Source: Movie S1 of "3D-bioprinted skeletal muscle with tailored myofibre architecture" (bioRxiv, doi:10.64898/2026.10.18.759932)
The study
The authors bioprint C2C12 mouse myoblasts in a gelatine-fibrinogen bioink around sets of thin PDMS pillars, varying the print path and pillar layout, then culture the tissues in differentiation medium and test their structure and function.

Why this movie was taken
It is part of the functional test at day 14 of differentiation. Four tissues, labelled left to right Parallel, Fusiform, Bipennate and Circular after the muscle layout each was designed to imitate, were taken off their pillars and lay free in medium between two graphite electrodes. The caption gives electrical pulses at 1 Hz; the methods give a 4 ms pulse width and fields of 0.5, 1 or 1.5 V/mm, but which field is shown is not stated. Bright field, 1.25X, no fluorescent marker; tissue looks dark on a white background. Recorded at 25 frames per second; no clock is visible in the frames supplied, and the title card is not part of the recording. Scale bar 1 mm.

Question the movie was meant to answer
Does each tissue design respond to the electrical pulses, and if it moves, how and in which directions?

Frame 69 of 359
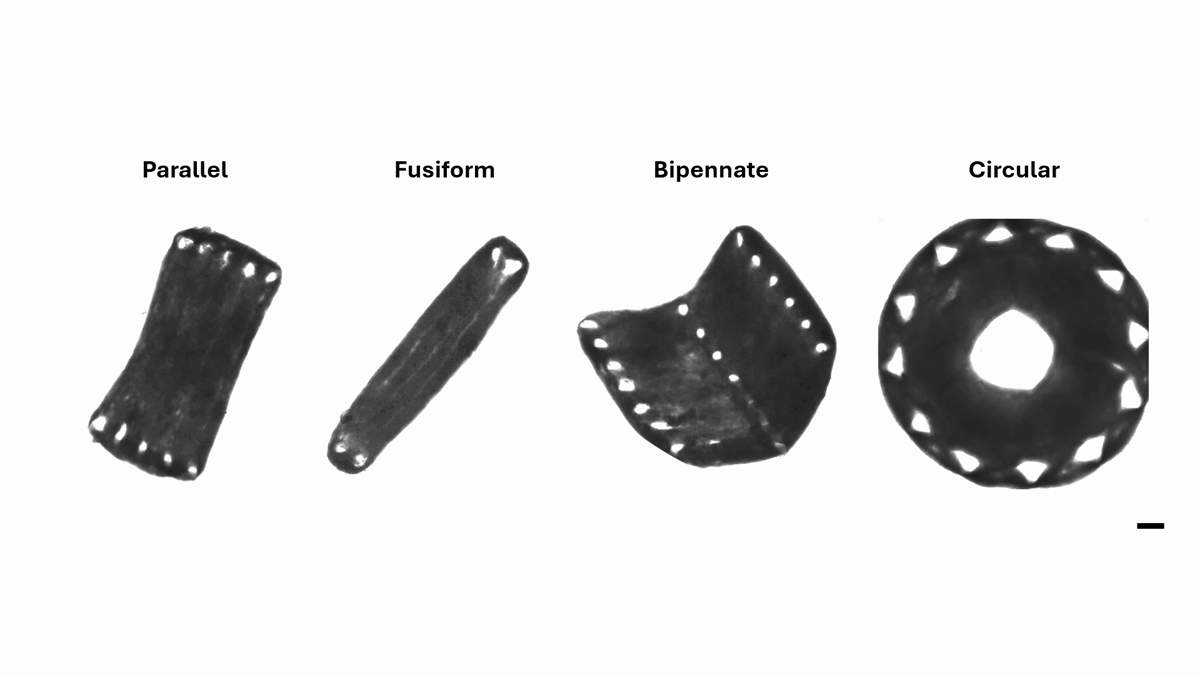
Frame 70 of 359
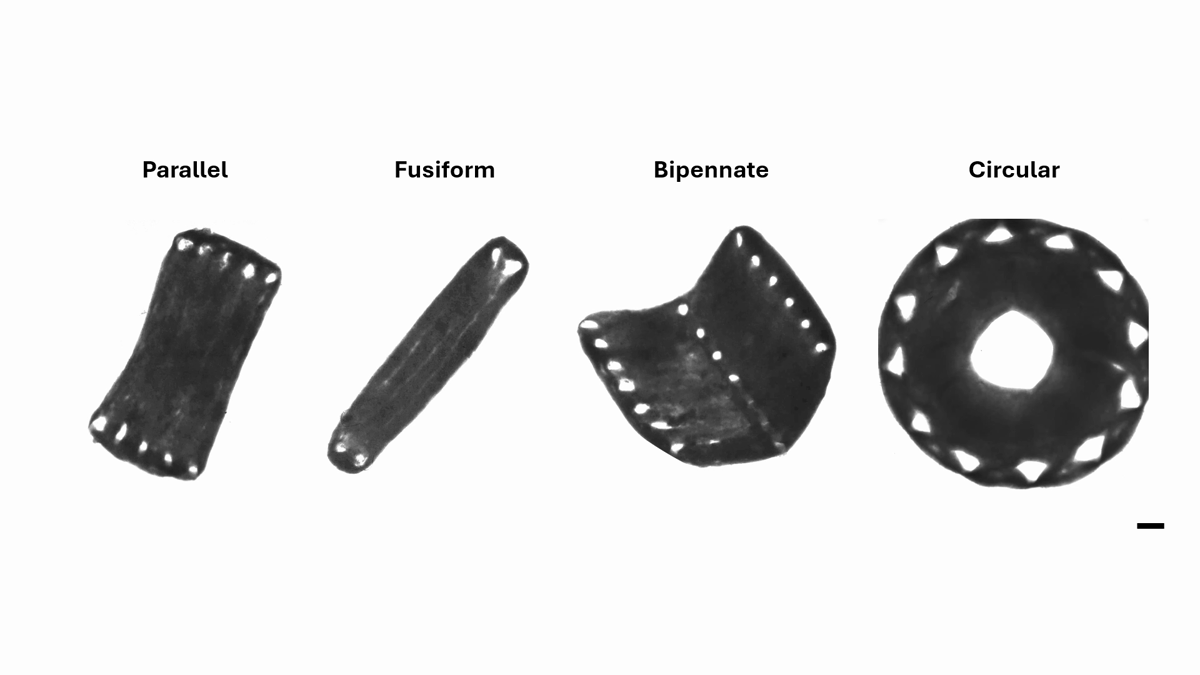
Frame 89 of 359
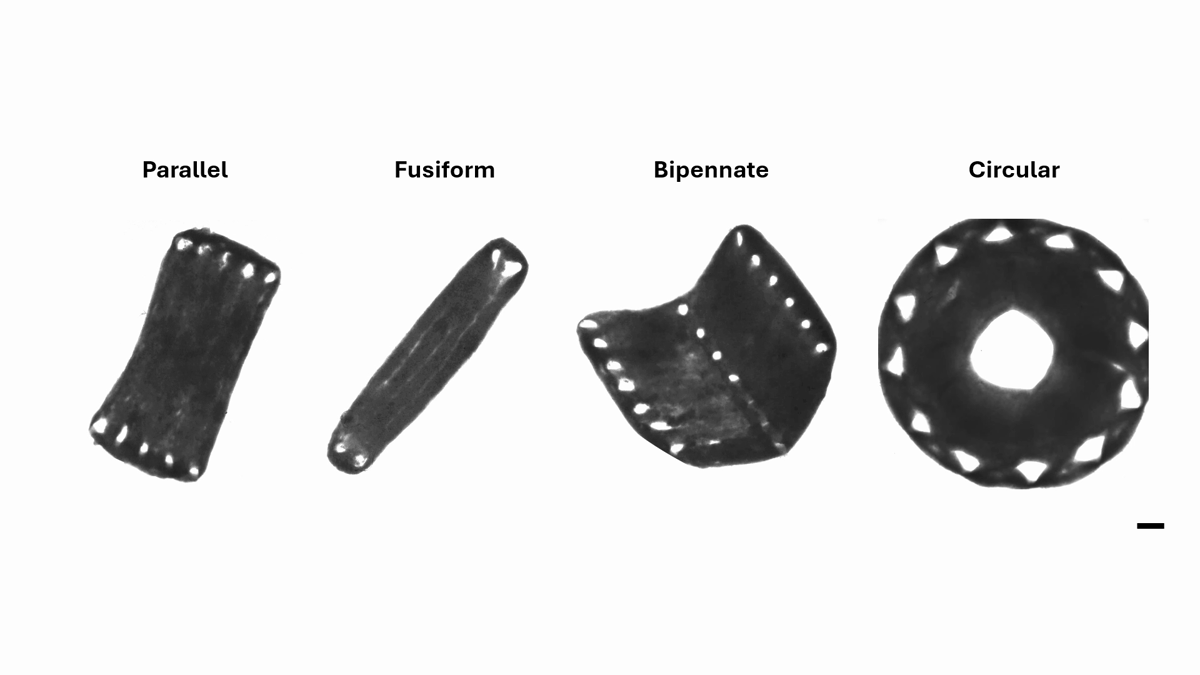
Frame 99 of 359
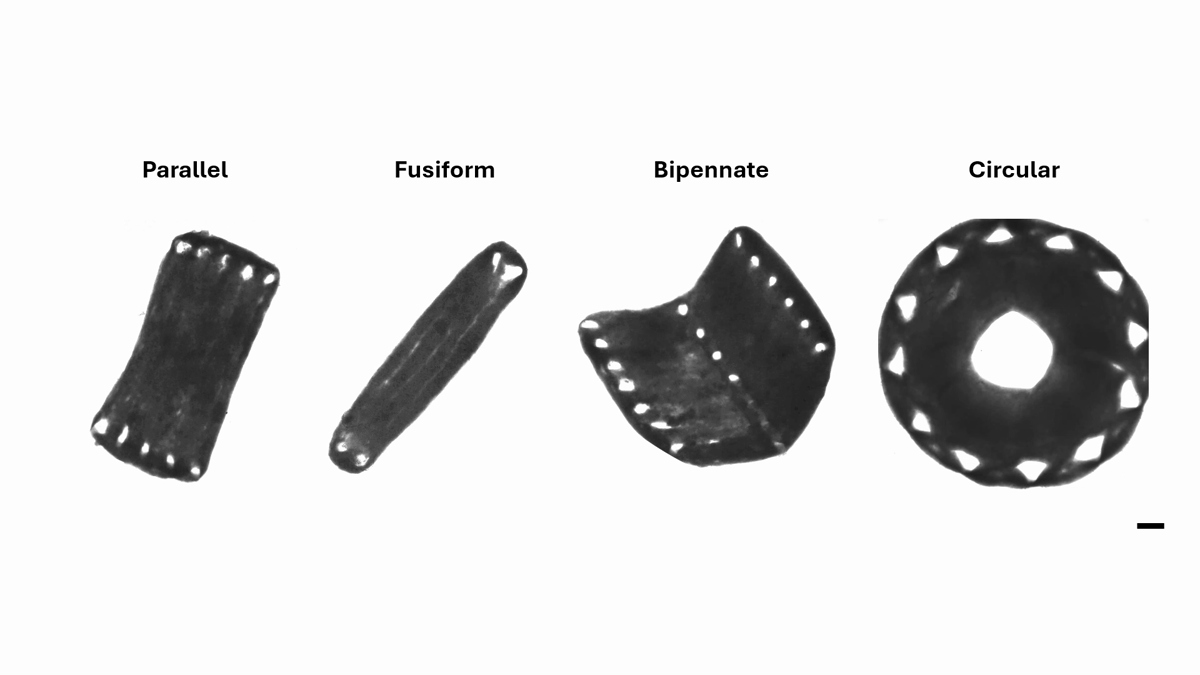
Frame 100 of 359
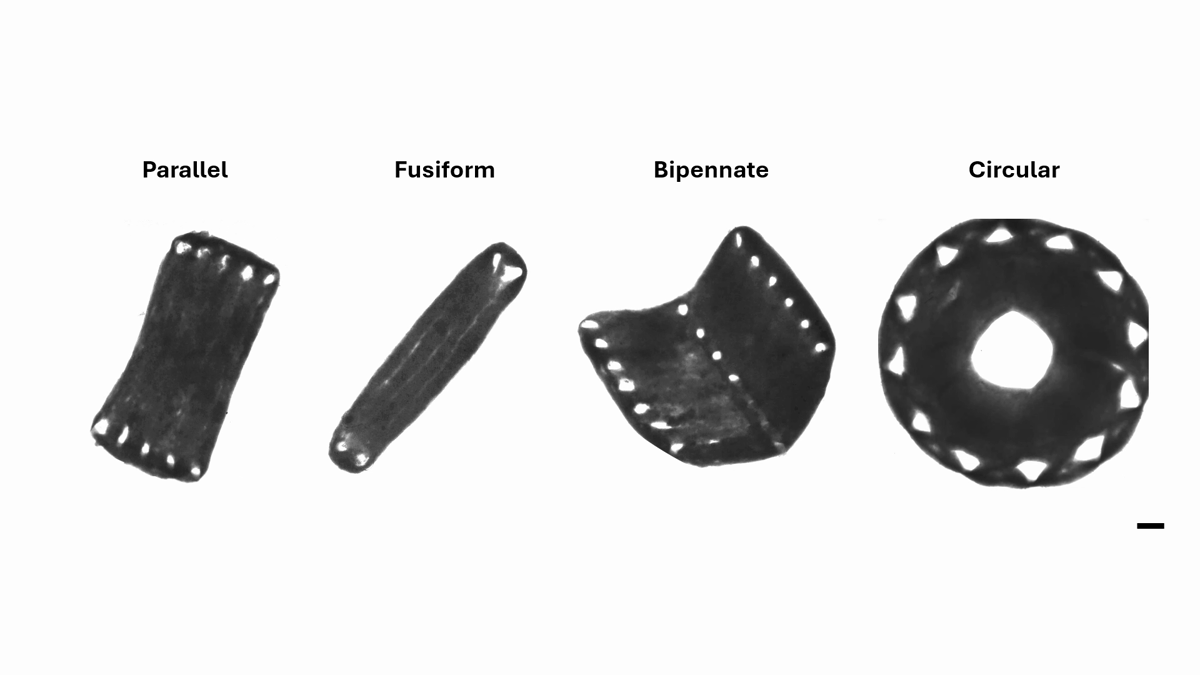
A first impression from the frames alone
Shortened set builds up twitch by twitch, with a different course in each design. Seen: no tissue returns fully to its first resting shape. Before the tenth twitch Fusiform is about 1.2% short, Bipennate's tips about 1.3% closer, Parallel about 0.7% short, and Circular's opening about 1.7% smaller in area. The build-up differs: about half of Fusiform's set is present after two twitches and it then slips about 0.1% per cycle, whereas Bipennate has only about 0.2% after two twitches and then adds a roughly constant step. Twitch depth does not fall, so this is not fatigue. Inference: the early loss in Fusiform suggests slack or a viscoelastic element being taken up, and the even step in Bipennate suggests frictional ratcheting or growing residual tension. Circular is informative because its opening tightens evenly, which medium flow or a single sticking point would not easily produce.

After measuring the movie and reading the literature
Free muscle tissues stay shorter after each twitch
Four of four lab-printed muscle pieces lying free in a dish regain only part of their size after each electrical twitch and are about 1-2% smaller before the tenth pulse, but the film cannot tell whether slow relaxation, sliding against the dish, curling or lasting deformation causes it.

The tests that would identify a cause are missing: no unpulsed tissue, no minutes after the last pulse, no side view, no drug. There is one tissue per design.

What is seen is clear. A skeletal muscle taken off its anchors has nothing outside it to pull it long again after a twitch. I tracked pillar holes and outlines through ten twitches. Four of four tissues rest smaller before twitch ten than before twitch one: Parallel by 0.7-0.8% of length, Fusiform 1.1-1.2%, Bipennate tips 1.5-1.8% of spacing, Circular opening 1.7% of area. On the main measure of each tissue, 9 of 9 steps are downward; on secondary measures 7 to 9 of 9. Between pulses the tissues lengthen or stay level, which background drift would not give, and focus and grey level are steady. The rest before the first pulse is too short to be a full control.

The described difference in course mostly holds. Fusiform has half its loss before twitch three. Thereafter Fusiform, Parallel and the Circular rim (as area) each lose about 0.08% per twitch, and Bipennate tips about 0.20%. The Bipennate step is not even everywhere: one wing line saturates and another barely changes after the first twitch.

The suggested mechanisms remain untested. Fusiform's early loss need not be slack: Fusiform, Parallel and Circular are still relaxing when the next pulse comes in 9 of 9 intervals each, so part of the set is incomplete relaxation at 1 Hz. Bipennate tips, in contrast, are level before each pulse yet sit lower each time, although two left-wing lines still relax in 7 of 9 intervals. A held midline with wings that fail to slide back fits the nearly still midline holes. Wings curling out of plane fit the shrinkage in both directions. The film cannot separate these. Fusiform widens as it shortens, so tilt is unlikely there.

No other movie repeats the test. In S4 a partly detached frontalis ends slightly short after one tetanus, with the camera steady, but the follow-up is brief. S2 and S3 are unusable.

The paper reports peak contraction; Fig. 4 and the passages read do not mention residual shortening. Residual strain after stretch is known in anchored smooth-muscle microtissues (PMC5037370), while anchored light-driven ones return to baseline (PMC9911700). What is left as new is the twitch-by-twitch count in unanchored muscle: a modest effect, useful mainly as a warning that percentage contraction depends on the resting length chosen.

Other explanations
These can coexist, so figures do not sum to 100.
Continuous background drift (about 3%): disfavoured. Circular rim at rest -0.0004±0.0004 % per frame against -0.0027 needed; between pulses tissues lengthen or stay level. But rest lasts only 10 frames, Fusiform's rest slope (-0.0026±0.0010) equals the drift needed, and Bipennate tips drift outward at rest (+0.017±0.002). For Fusiform the evidence is the re-lengthening in 9 of 9 intervals.
Focus or brightness (under 3%): grey level and sharpness vary by about 3% or less.
Out-of-plane tilt or curl: about 5% for Fusiform, which widens 0.75% as it shortens 1.2%. About 30% for Bipennate: wing lines and both outer edges shrink (right -0.60%, left -1.12%) and projected area falls about 1.6%. No side view can test it.
Residual active tension or rising calcium (about 20%): allowed by the slow tail; not measured.
Slow viscoelastic or plastic change alone (about 25%): allowed; needs minutes after the last pulse.
Slack take-up in Fusiform: no slack seen; incomplete relaxation fits better.
Editing fault: the short first interval and a missing duplicate near frame 72 suggest dropped frames. This affects first-twitch timing, not later rest lengths; not proven.

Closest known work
Nearest: PMC5037370 (opened, passages read). Smooth-muscle microtissues keep a small residual strain after stretch, permanent once cells are lysed. Same: residual strain in a cell-matrix tissue. Differs: external stretch, anchored, smooth muscle. Left as new: residual shortening counted twitch by twitch in four unanchored skeletal tissues.
PMC9911700 (opened, passages read): light-driven fibroblast microtissues return to baseline; six spaced pulses left modulus unchanged. Opposite result, anchored, full relaxation allowed.
PMC12487923 (opened, passages read): 1 Hz stimulation of 3D muscle; no residual length in the passages read.
PMC4400131, PMC10560558 (abstracts in search only): history-dependent fibre stiffness, not length loss of free tissue.
Ten title-and-abstract searches gave no direct match; full texts were not searched.

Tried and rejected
Loop reset, focus, grey level and background drift were tested and disfavoured. Saturating, linear and jump-plus-linear courses were compared. The angle between the two Bipennate tips about its top midline hole changes by 0.08 degrees or less, so in-plane hinging does not explain the closing tips. Hole tracks that jumped (Parallel 5 and 10, Bipennate 6, Fusiform 1) were not used. Camera drift in S4 was tested with fixed marks and rejected. S4 area at thresholds 140 and 160 was unreliable. A check failed on an import. My earlier range of 12-22% for Bipennate omitted a line at 7% and is corrected.

